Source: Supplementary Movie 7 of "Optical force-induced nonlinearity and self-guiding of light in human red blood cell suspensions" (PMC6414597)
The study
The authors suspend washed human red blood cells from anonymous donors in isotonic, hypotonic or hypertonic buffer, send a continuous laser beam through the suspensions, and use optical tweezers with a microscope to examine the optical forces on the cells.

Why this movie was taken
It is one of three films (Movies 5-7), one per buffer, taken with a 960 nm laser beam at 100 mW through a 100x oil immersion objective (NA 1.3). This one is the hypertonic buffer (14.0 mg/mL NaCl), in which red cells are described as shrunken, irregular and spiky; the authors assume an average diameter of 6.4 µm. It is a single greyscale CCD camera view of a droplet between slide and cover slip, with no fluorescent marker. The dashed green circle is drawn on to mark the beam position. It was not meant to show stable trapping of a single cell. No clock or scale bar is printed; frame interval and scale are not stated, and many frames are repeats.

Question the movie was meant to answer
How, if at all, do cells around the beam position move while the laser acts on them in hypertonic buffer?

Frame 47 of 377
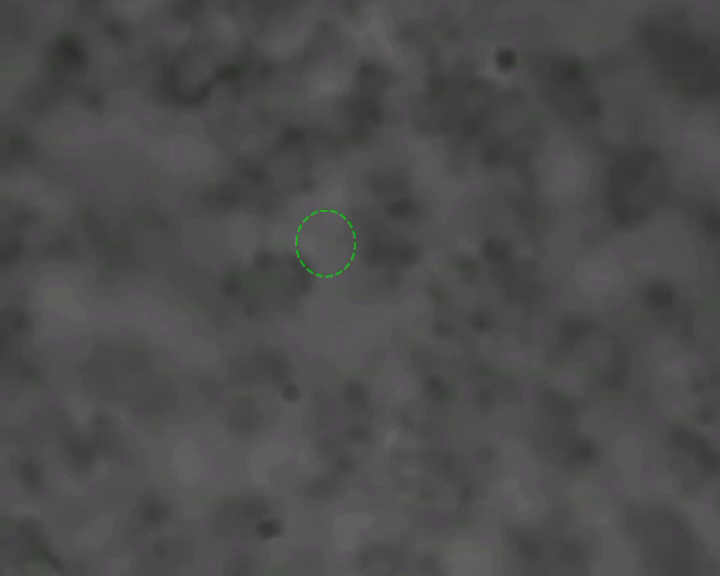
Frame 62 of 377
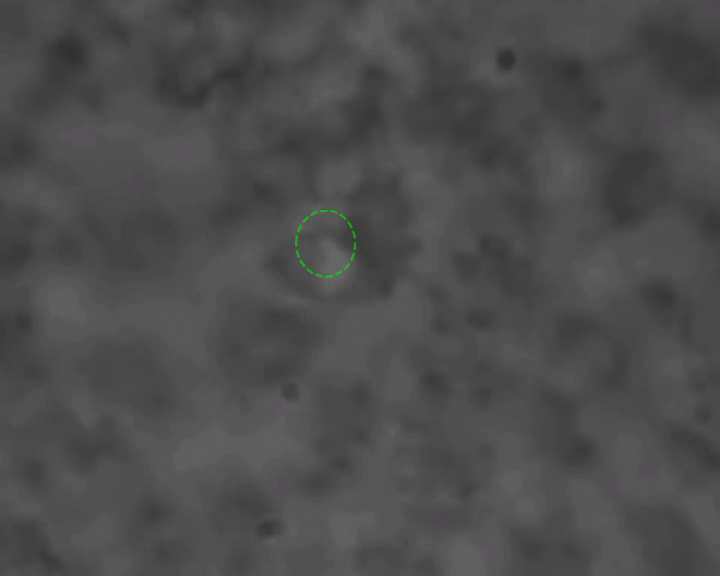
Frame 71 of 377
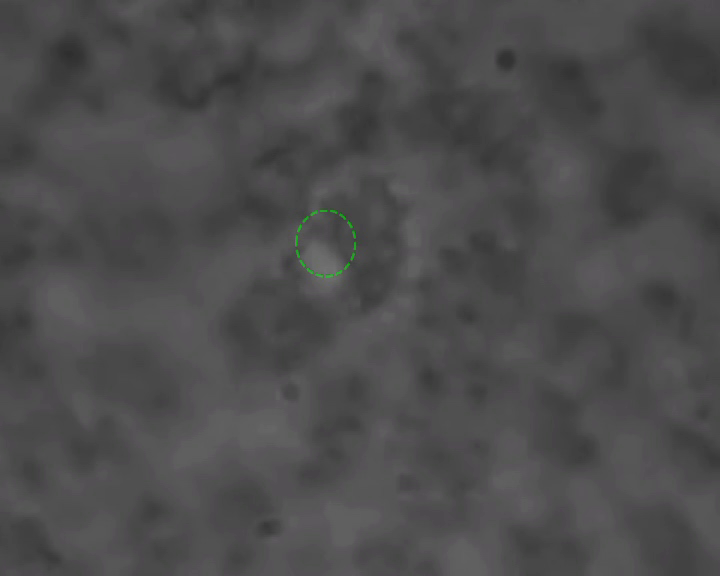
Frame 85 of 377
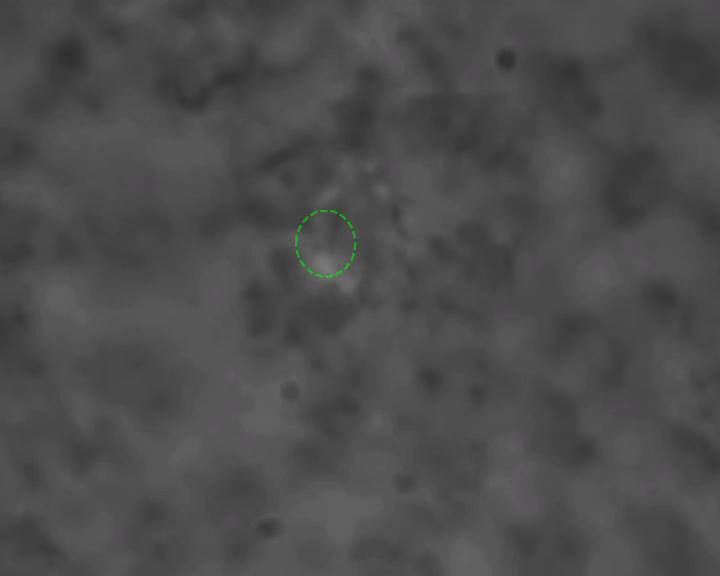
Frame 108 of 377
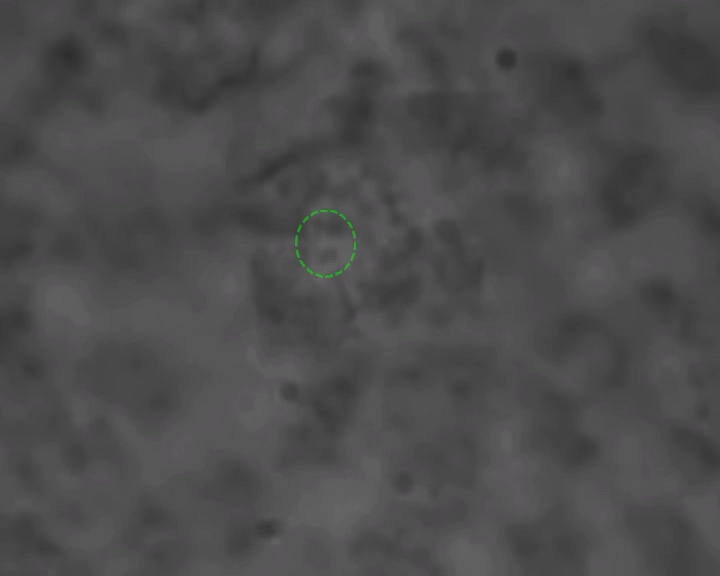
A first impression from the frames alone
Recruitment reaches farther than a tight focus alone should, and spreads outward with a delay. Seen: cells touching the beam site change first (43-53), the cell below and features to the right move later (62-95), and the outer right-hand lobes close in later still (108-137). Established: the in-plane gradient force of an NA 1.3 focus falls off within about a micrometre, much less than two cell widths. Inference: outer cells may be pulled at depths where the light cone is wide, carried by warm convective or thermo-osmotic inflow, dragged by neighbours, or reached by light redirected by cells already gathered. The notes treat gradient force as the simplest reading, but the range and delayed spread make it incomplete for the outer cells.

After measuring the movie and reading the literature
Laser pulls in red cells two cell-widths away
In one film of crowded, shrunken red cells, turning on a focused laser sets most of the image moving inward out to about two cell widths, and farther patches do not start later than nearer ones: cells arrive side by side, not as a wave spreading outward.

The first reader said that shrunken red cells are drawn in from two cell widths away, and that this spreads outward with a delay, which a tight focus should not do. The reach holds in this one film. The outward spread does not.

The causes cannot be tested here: there is no depth, tracer or laser clock. I counted image patches, not cells.

Reach. Before about frame 38 patches show only small two-sided motion. Afterwards 172 of 213 patches at 180-250 px from the beam (roughly 10-14 µm at my estimated scale) shift inward by over 5 px and none outward; pre-onset motion over the same duration would give 34 in and 46 out. A synthetic shift of the inner zone alone leaves far patches still.

Delay. Start time judged by a threshold rises with distance in 4 of 8 directions. But far patches move more slowly and so cross any threshold later. The time to half of each patch's own shift removes that bias. It shows no link with distance (rho -0.02, 407 patches; 0 of 9 independent-patch grids significant), and 5 of 8 directions run the other way. A shorter window does leave a rise in two directions, left and right. The late right-hand cells are real, but they are late because of their side: left patches move at about step 9, right at 12-17, down and down-right at 15-19.

Other films. Far inward patches number 50 of 218 in isotonic and 35 of 206 in hypotonic buffer, the latter no more than drift before onset. This follows the paper's order of trap strength, with one film each. The low-aperture film goes against my simplest reading: its slow inflow within 130 px is, at its lower magnification, about 14-18 µm, as far as here, though its light cone is narrower.

Meaning. Light from a wide cone, the size of the cells, and neighbours dragging and refilling together explain most of this, by inference. The cone alone does not. Heat-driven inflow is not excluded. Redirected light loses its main support, since near patches do not move first overall. Cells come into focus as they arrive, so some sideways motion may be apparent.

The paper draws arrows on this film in Fig. 3c and reports attraction and clustering, without range or timing in what I read. Cone-shaped capture with fluid coupling is known for nanoparticles (PMC10623636). What is left is a modest measurement of a known kind.

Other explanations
Warm convective or thermo-osmotic inflow (about 15%): fits near-simultaneous far motion, the short field-wide pulse in Movie 5 (0.8-0.9 px/step to 320 px) and the far slow inflow in Movie 8. Against: strong direction dependence in Movie 7 and no far inflow above drift in Movie 6 at the same stated power. Not tested: no tracers; the fixed dark dots are probably dirt in the optics.
Light redirected by gathered cells (about 5%): predicts near before far; half-rise times show no such order overall, and only L and R in one window.
Apparent motion (about 15%): refocusing or defocused shadows of cells moving in depth could mimic sideways shift. Not separable without depth data.
Other or mixed (about 5%).
Stage drift, template leakage and repeated frames are excluded as the cause of far motion.

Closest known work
PMC6414597 (opened): nearest, the same film; multi-cell attraction and its osmotic order are reported. Left as new: patch counts for reach and the lack of a distance-dependent delay, in single films.
PMC10623636 (opened, passages): 200 nm beads enter a trap along a shallow cone, with hydrodynamic coupling between particles. Same: cone-shaped capture, neighbour coupling. Differs: nanoparticles, tracked in 3D.
PMC9464242 (opened, passages): gold nanoparticles bound outside the focus by scattered light, growing outward. Differs: gold at an interface; the outward order is not found here.
PMC7644619 (search summary only): heat-driven transport of beads and Jurkat cells using an added absorber.

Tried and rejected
Threshold onset: biased late for slow, far patches; replaced by half-rise time. Frame differences by radius: mix sharpening with motion. Dense optical flow: smoothing can spread motion. Sink fit: poor, not used. Movie 4 tracking: shared upward drift, no marker; dropped as evidence. My earlier use of Movie 8 as evidence against far inflow ignored its magnification and is withdrawn. Movies 1, 2, 3 and 9 not opened.

